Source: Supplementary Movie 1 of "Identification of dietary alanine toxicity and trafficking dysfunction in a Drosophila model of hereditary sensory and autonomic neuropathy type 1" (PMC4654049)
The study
The authors express a fly version of a disease-linked mutant enzyme subunit, dSpt1 C129W (serine palmitoyl-transferase subunit 1, first step of sphingolipid synthesis), in Drosophila and study its effects on survival, synapses, sensory neurons and larval behaviour.

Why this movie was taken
To probe the central synapses of the class IV dendritic arborization neurons, sensory cells of the larval body wall that respond to noxious stimuli. Channelrhodopsin, a light-gated channel, is co-expressed with dSpt1 C129W in these neurons using ppk-GAL4, so light can activate them directly. One view of a whole larva, apparently in a liquid droplet; the bright fixed spots look like reflections. The first frame is in ordinary illumination and the last is green; this probably reflects a change of light or filter for stimulation, but the paper does not say so, and no green marker is stated. 120 frames; frame interval, light wavelength and scale are not given. No control larva is identified.

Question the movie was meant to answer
What, if anything, does a larva expressing the mutant protein do when its class IV neurons are activated by light?

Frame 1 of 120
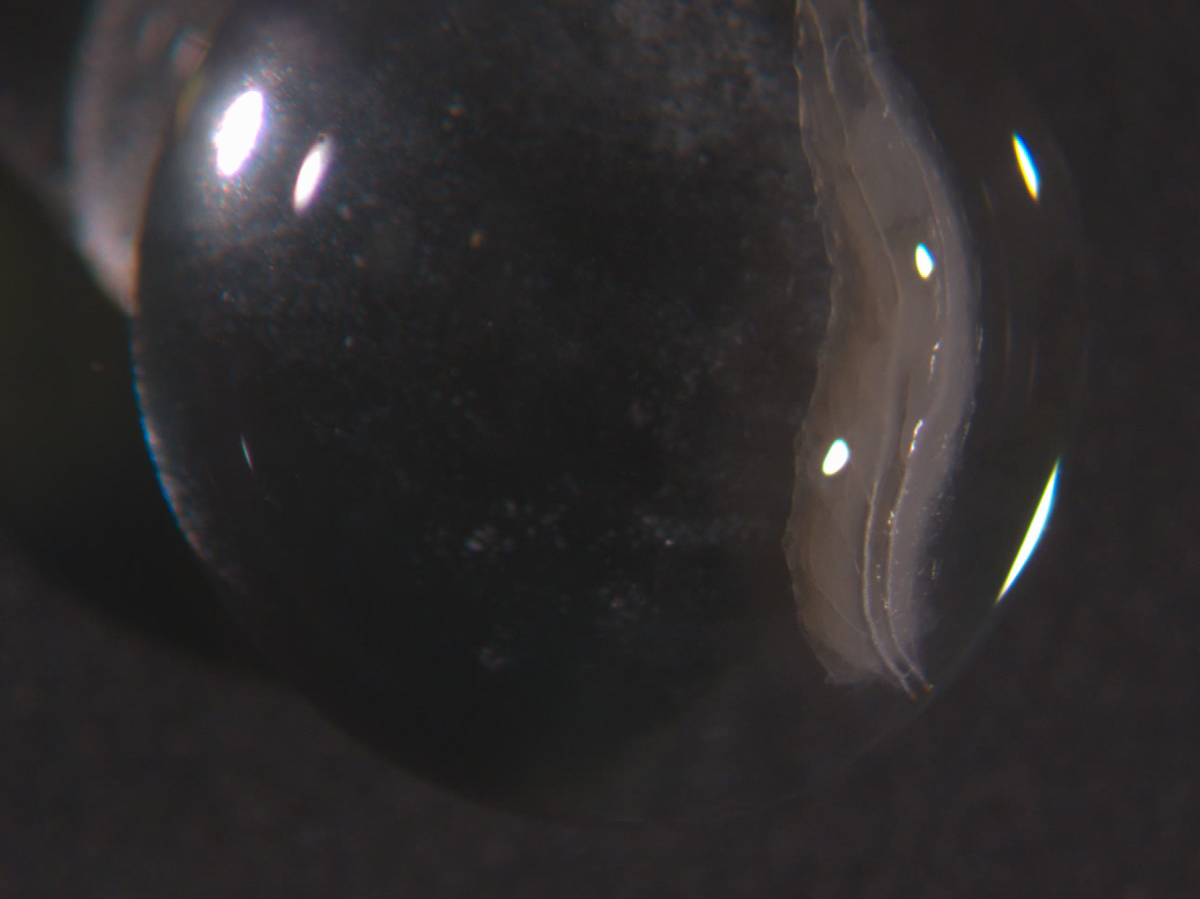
The larva's body wall is tiled by class IV dendritic arborization neurons, whose branched dendrites lie beneath the epidermis and whose axons run to the ventral nerve cord. From other work, harsh touch or heat depolarizes these cells. Their central synapses then drive interneurons and motor circuits that bend the body into a C and roll it corkscrew-fashion, a manoeuvre that can dislodge a parasitoid wasp. Here ppk-GAL4 drives both channelrhodopsin and dSpt1 C129W in them. Light should admit cations and fire the neurons directly, bypassing their natural transduction step, so a behavioural response would indicate that spikes still pass through the mutant-expressing neurons' output synapses to the motor system. A missing response would be harder to interpret without a control.

At this point the larva lies extended in a gentle curve, without the tight bend of nociceptive escape, under ordinary illumination that is presumably the pre-stimulus state. Two air-filled dorsal tracheal trunks run down the body and converge on the brownish posterior spiracles, marking the tail; the head end is out of view. The trunks sit toward one flank, so the larva is probably tilted, and their sideways shift would report a roll. One frame cannot show whether it is crawling or resting.

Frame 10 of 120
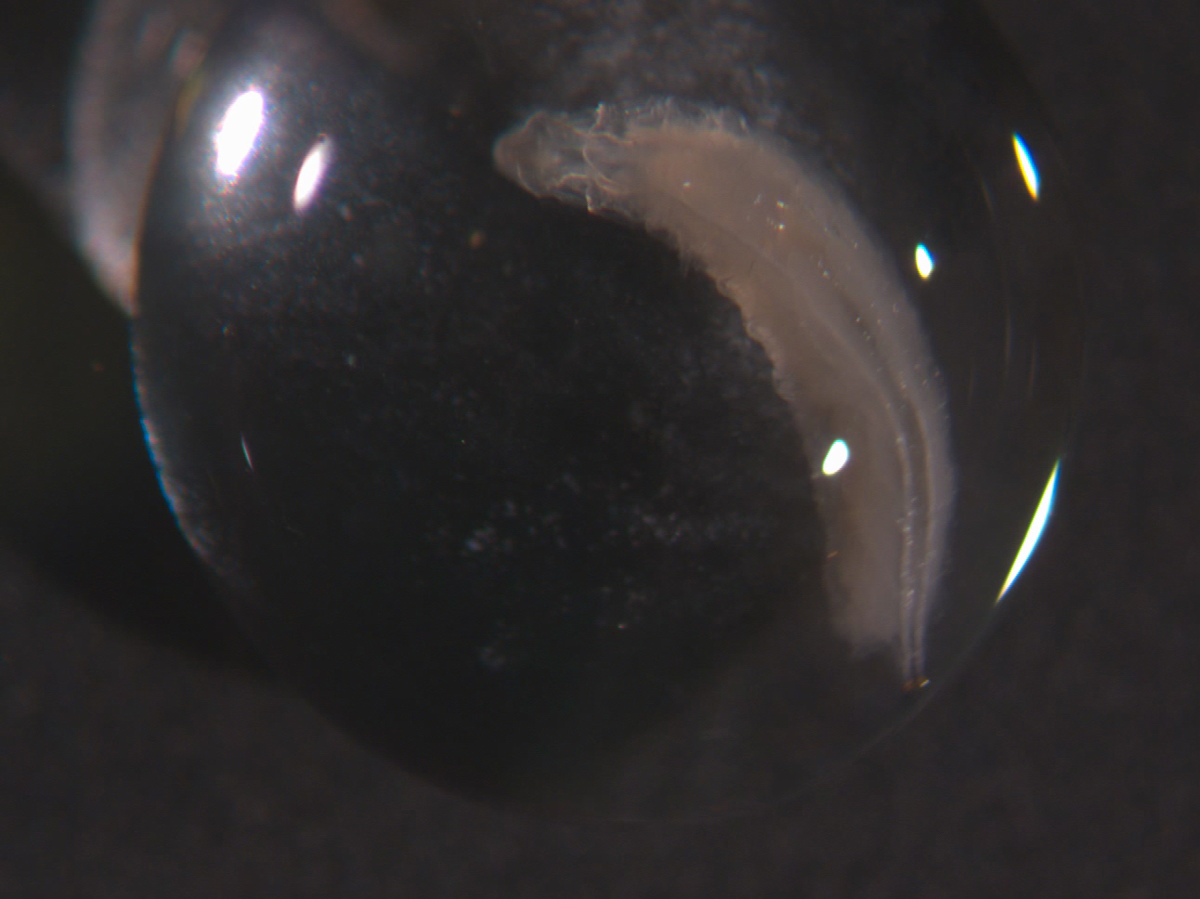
The larva is bending its front half into a broad, one-sided curve, probably because body-wall muscles along the inner side are contracting more strongly than those opposite. The head enters view and sweeps progressively inward over several frames while the spiracles stay almost in place, so the rear acts as an anchor. Cuticle along the inner side buckles into folds, as expected when those segments shorten, and the narrow head segments then extend forward.

The tracheal trunks stay near the outer flank, so the larva has not rolled, and the bend is toward its ventral or ventrolateral side. Illumination has not visibly changed, so this is most simply spontaneous turning or exploration, driven by the central motor circuits. White light partly activating channelrhodopsin cannot be excluded. The movement shows that the muscles and motor output can produce strong bending, so a weak response later could not easily be blamed on general paralysis.

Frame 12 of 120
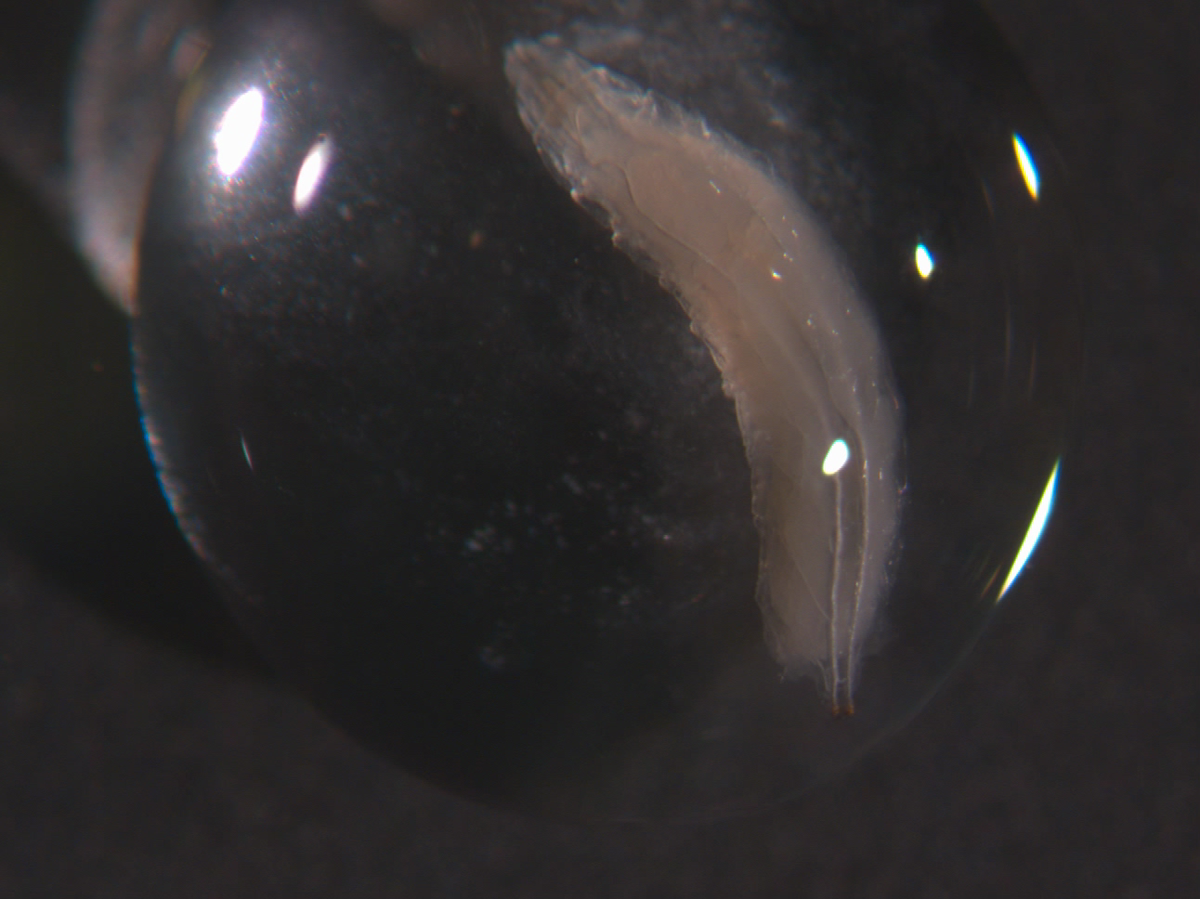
The larva is releasing its bend and swinging its front half back outward, probably because the inner-side muscles relax while those on the outer side take up tension against the fluid-filled body cavity. The head first draws in slightly, then sweeps away from the inner side, leaving a gentler curve. The tail is no longer a fixed anchor: the spiracles slide toward the inner side as the head goes the other way, as might be expected of a body with poor grip in liquid.

The body also turns a little about its long axis. The posterior tracheal trunks shift from near the outer flank toward the middle, and the two spiracles separate into view, so the dorsal side now faces us more squarely. This is a small, partial turn, perhaps passive twisting during straightening, and not a completed escape roll. With the illumination unchanged, spontaneous side-to-side exploration remains the simplest reading, though the turn could also be the start of a roll.

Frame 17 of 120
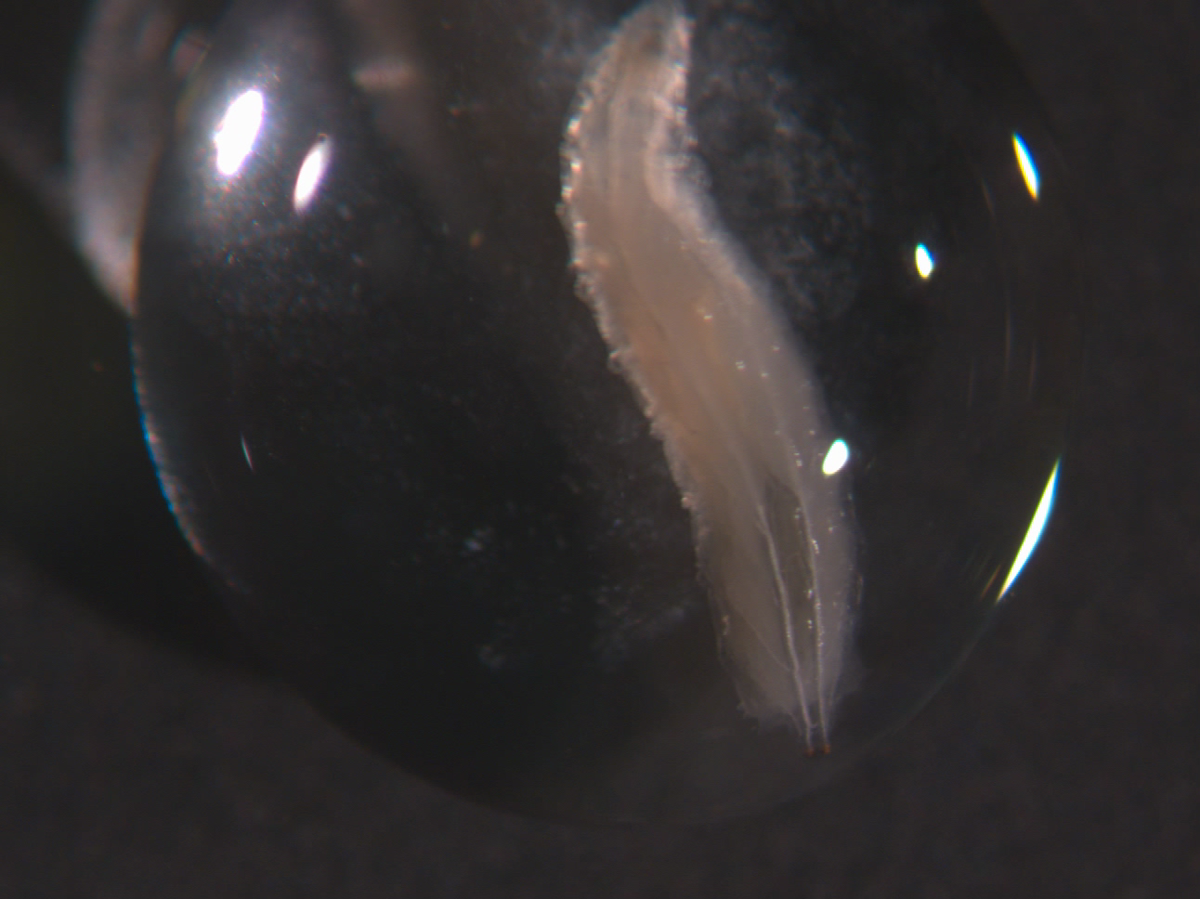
The larva is carrying its side-to-side sweep across to the opposite flank: the front third now bends away from its earlier inner side while the middle keeps some of the old curve, so the body forms a shallow S. Different segments can thus be recruited to opposite sides at once, probably through separately timed left and right motor output in the nerve cord. The front end first reaches forward out of view, then comes back bent the other way, with cuticle folding along the newly shortened side of the front segments. In the last two frames the tail and mid-body also slide backward, either from a brief retraction or because the animal slips in the liquid.

The posterior tracheal trunks are spaced slightly wider apart but stay toward the same flank, so the dorsal side turns a little further into view. That continues the small axial turn of the straightening without enlarging it much, which leaves a slow self-righting or exploratory twist likelier than a roll. With the illumination unchanged, spontaneous exploration still fits best.

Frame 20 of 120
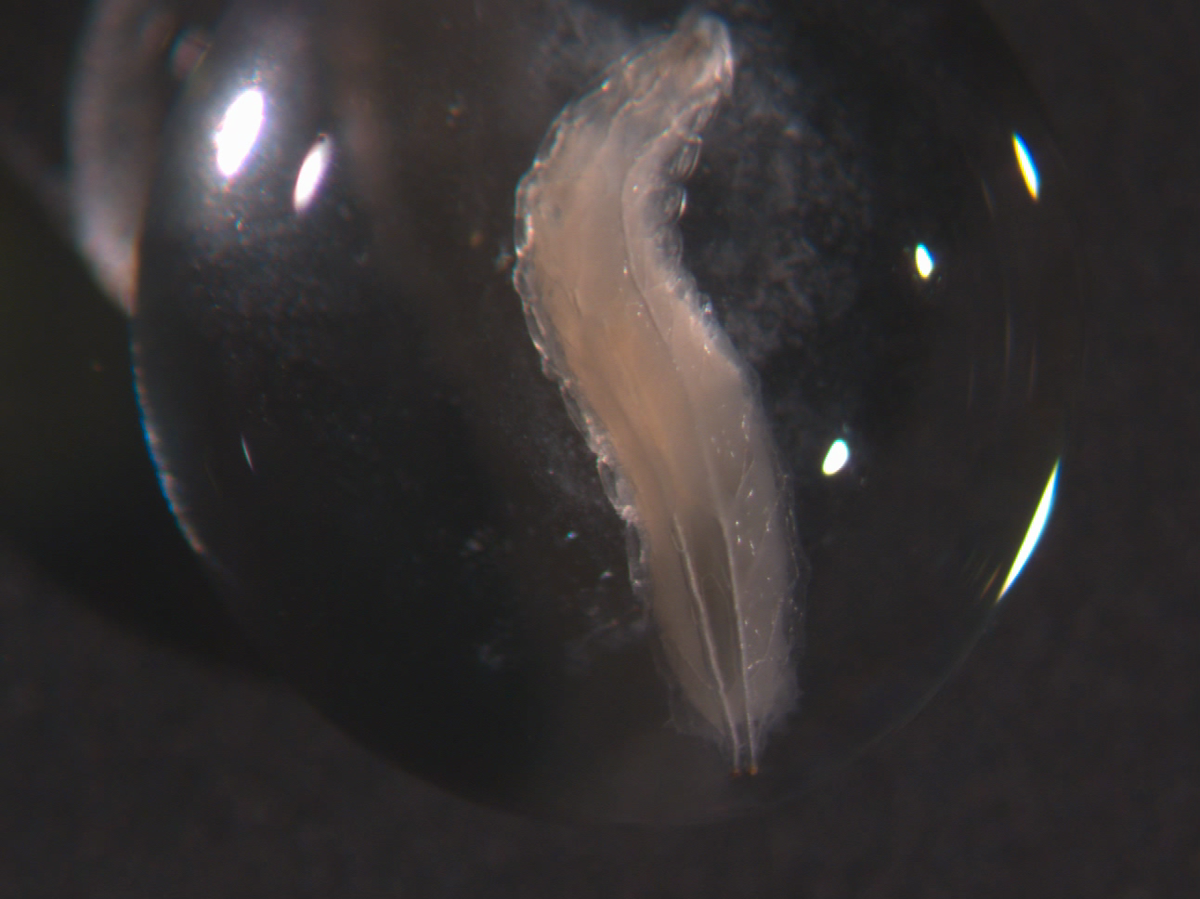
The larva is deepening the bend in its front half toward the new side, so the muscles along that flank are probably still shortening while the rear keeps part of the opposite curve. The head draws in slightly, then reaches out toward the inner side. Most of the swing comes in one frame step, followed by a smaller adjustment, and the inner cuticle gathers into deep folds. The tail slides the opposite way, as expected if the front's contraction swings a poorly anchored body in liquid.

The body also keeps turning about its long axis: the posterior tracheal trunks shift from toward one flank to the middle, exposing more of that flank's skin. With the dorsal side facing us more squarely, this bend is now mainly sideways. The turn goes on in the same direction as before, yet it remains far short of a roll. With illumination unchanged, exploration or self-righting is more likely than light-evoked escape.

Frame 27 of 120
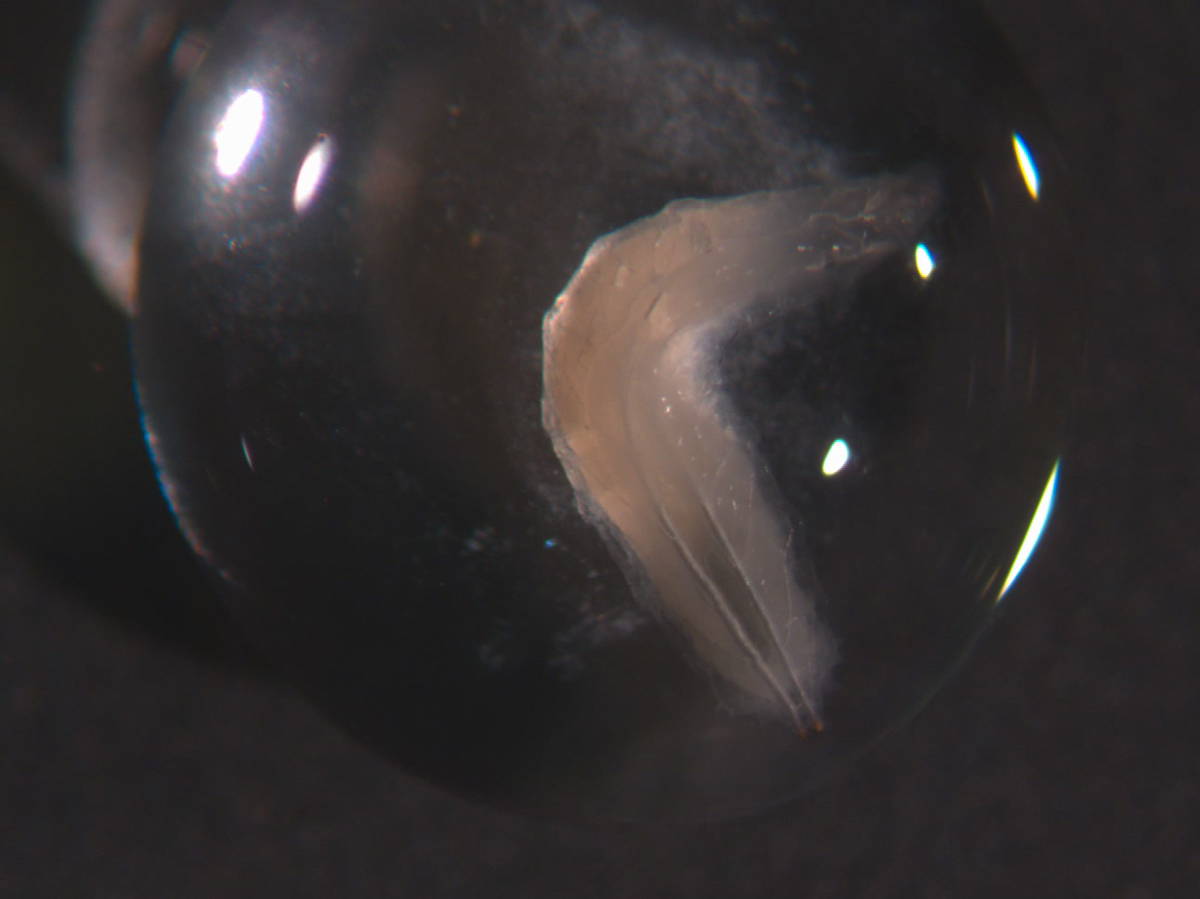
The larva is replacing its S-shape with a single one-sided bend of roughly a right angle, probably because contraction on the inner flank is recruiting more posterior segments. The sharpest point of the bend travels from the front third to mid-body, and the rear loses its opposite curve. This suggests that left-right motor asymmetry is spreading backward between neighbouring segments, although passive redistribution of tension could contribute. Inner cuticle crumples at the bend while the outer side stretches smooth. The segments ahead of it straighten and lengthen, so the head reaches outward, blurring as it leaves the focal plane, instead of curling back toward the tail.

The spiracles also swing toward the inner side, bringing the two ends closer. The shape now approaches the C-bend that precedes escape rolling, but the posterior tracheal trunks stay near the middle of the body, so the larva is not rolling. It builds in steps under unchanged illumination, so strong exploratory turning still fits best.

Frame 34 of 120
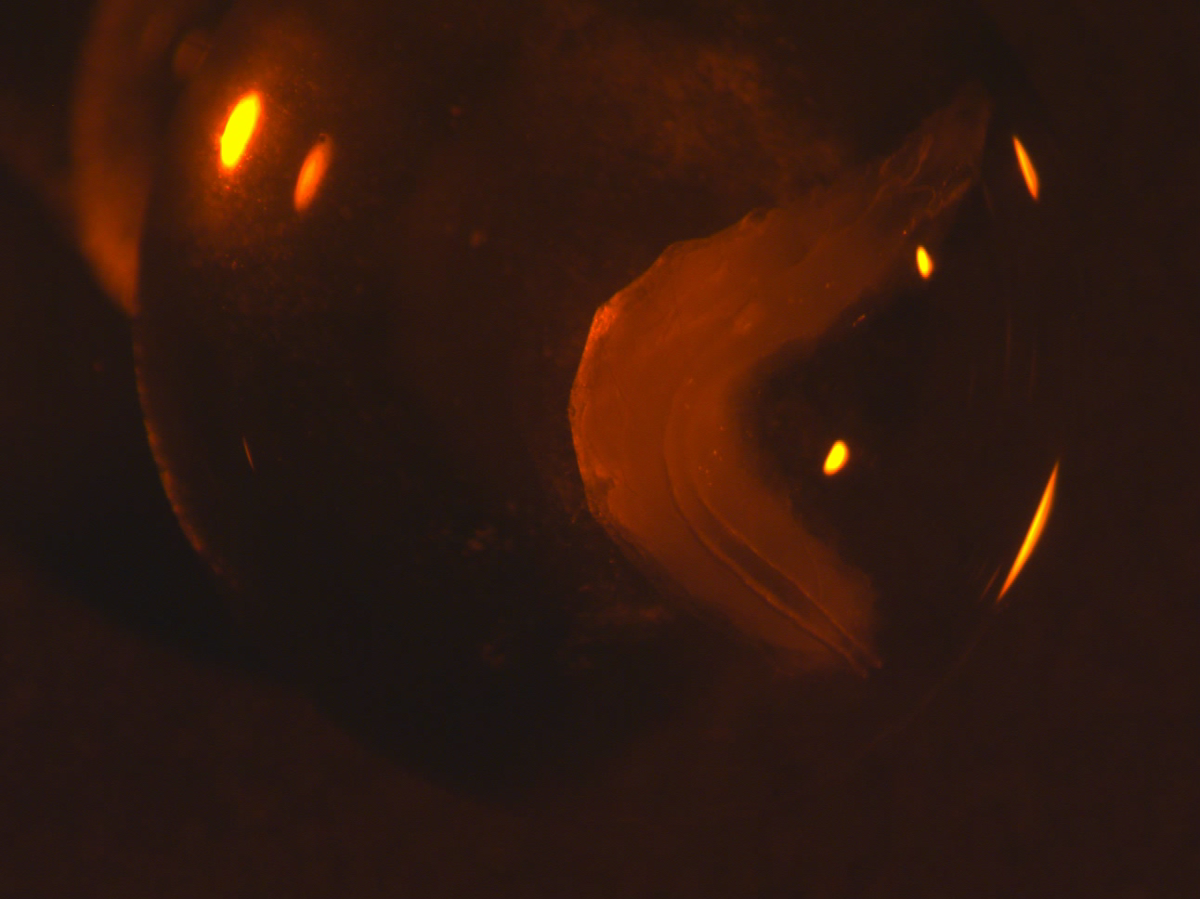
The larva is passing its bend farther back, with the front half straightening and reaching outward while contraction on the inner flank probably shifts to more posterior segments. The sharp mid-body kink broadens into a rounded curve, and the tracheal trunks, nearly straight before, now arc with the rear body wall. The spiracles swing toward the inner side as the head moves away, so much of the change may also be the whole bent body pivoting in the liquid. The overall bend stays near a right angle rather than closing into a tight C, and the trunks keep their place between the flanks, so there is no roll.

Most of this motion precedes an abrupt spectral change in the last two frames. The larva drifts on slowly through the change, without a startle or a tighter bend. This is probably a filter change. Channelrhodopsin-2, if that is the variant used, responds best to blue light, so whether the class IV neurons are now being driven is unknown, and two frames cannot establish a missing response.

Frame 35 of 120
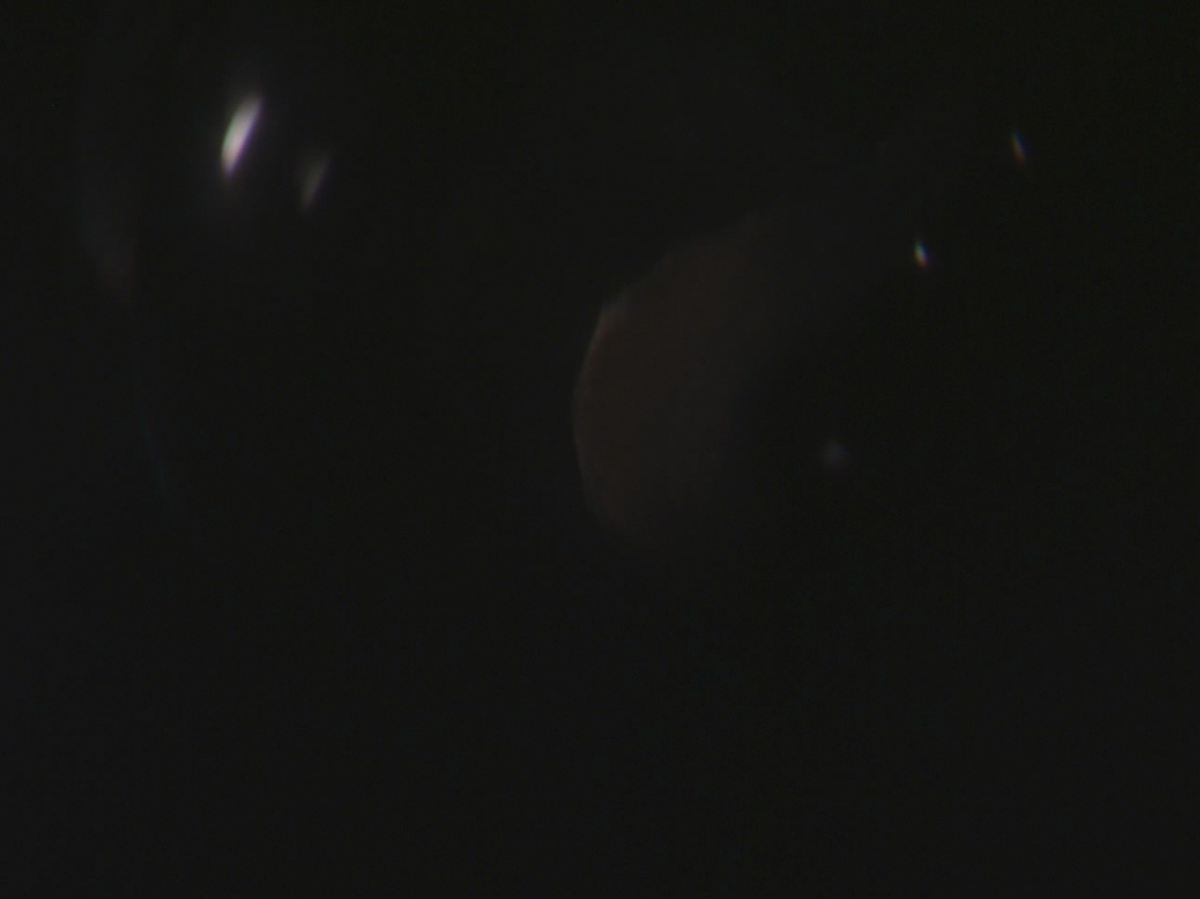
The larva holds its posture across this single frame step: the outer flank, the inner edge of the bend and the slope of the front half all lie where they were, so the body-wall muscles have produced no visible new contraction or release. The rear and head are not retracted. They simply fall outside the dim remaining light, so neither the tracheal trunks nor the spiracles can be used to check for a roll or a tail movement.

The drop to near-darkness, with the earlier spectral cast gone, supports the idea that the filter or lamp is being switched. Channelrhodopsin is probably receiving little visible light now, although blue light blocked from the camera cannot be excluded. Stillness over one step therefore says nothing about transmission from the mutant-expressing class IV neurons. Its value is as a reference: the larva enters the next light condition already bent near a right angle, so only a further tightening or a roll would suggest evoked escape.

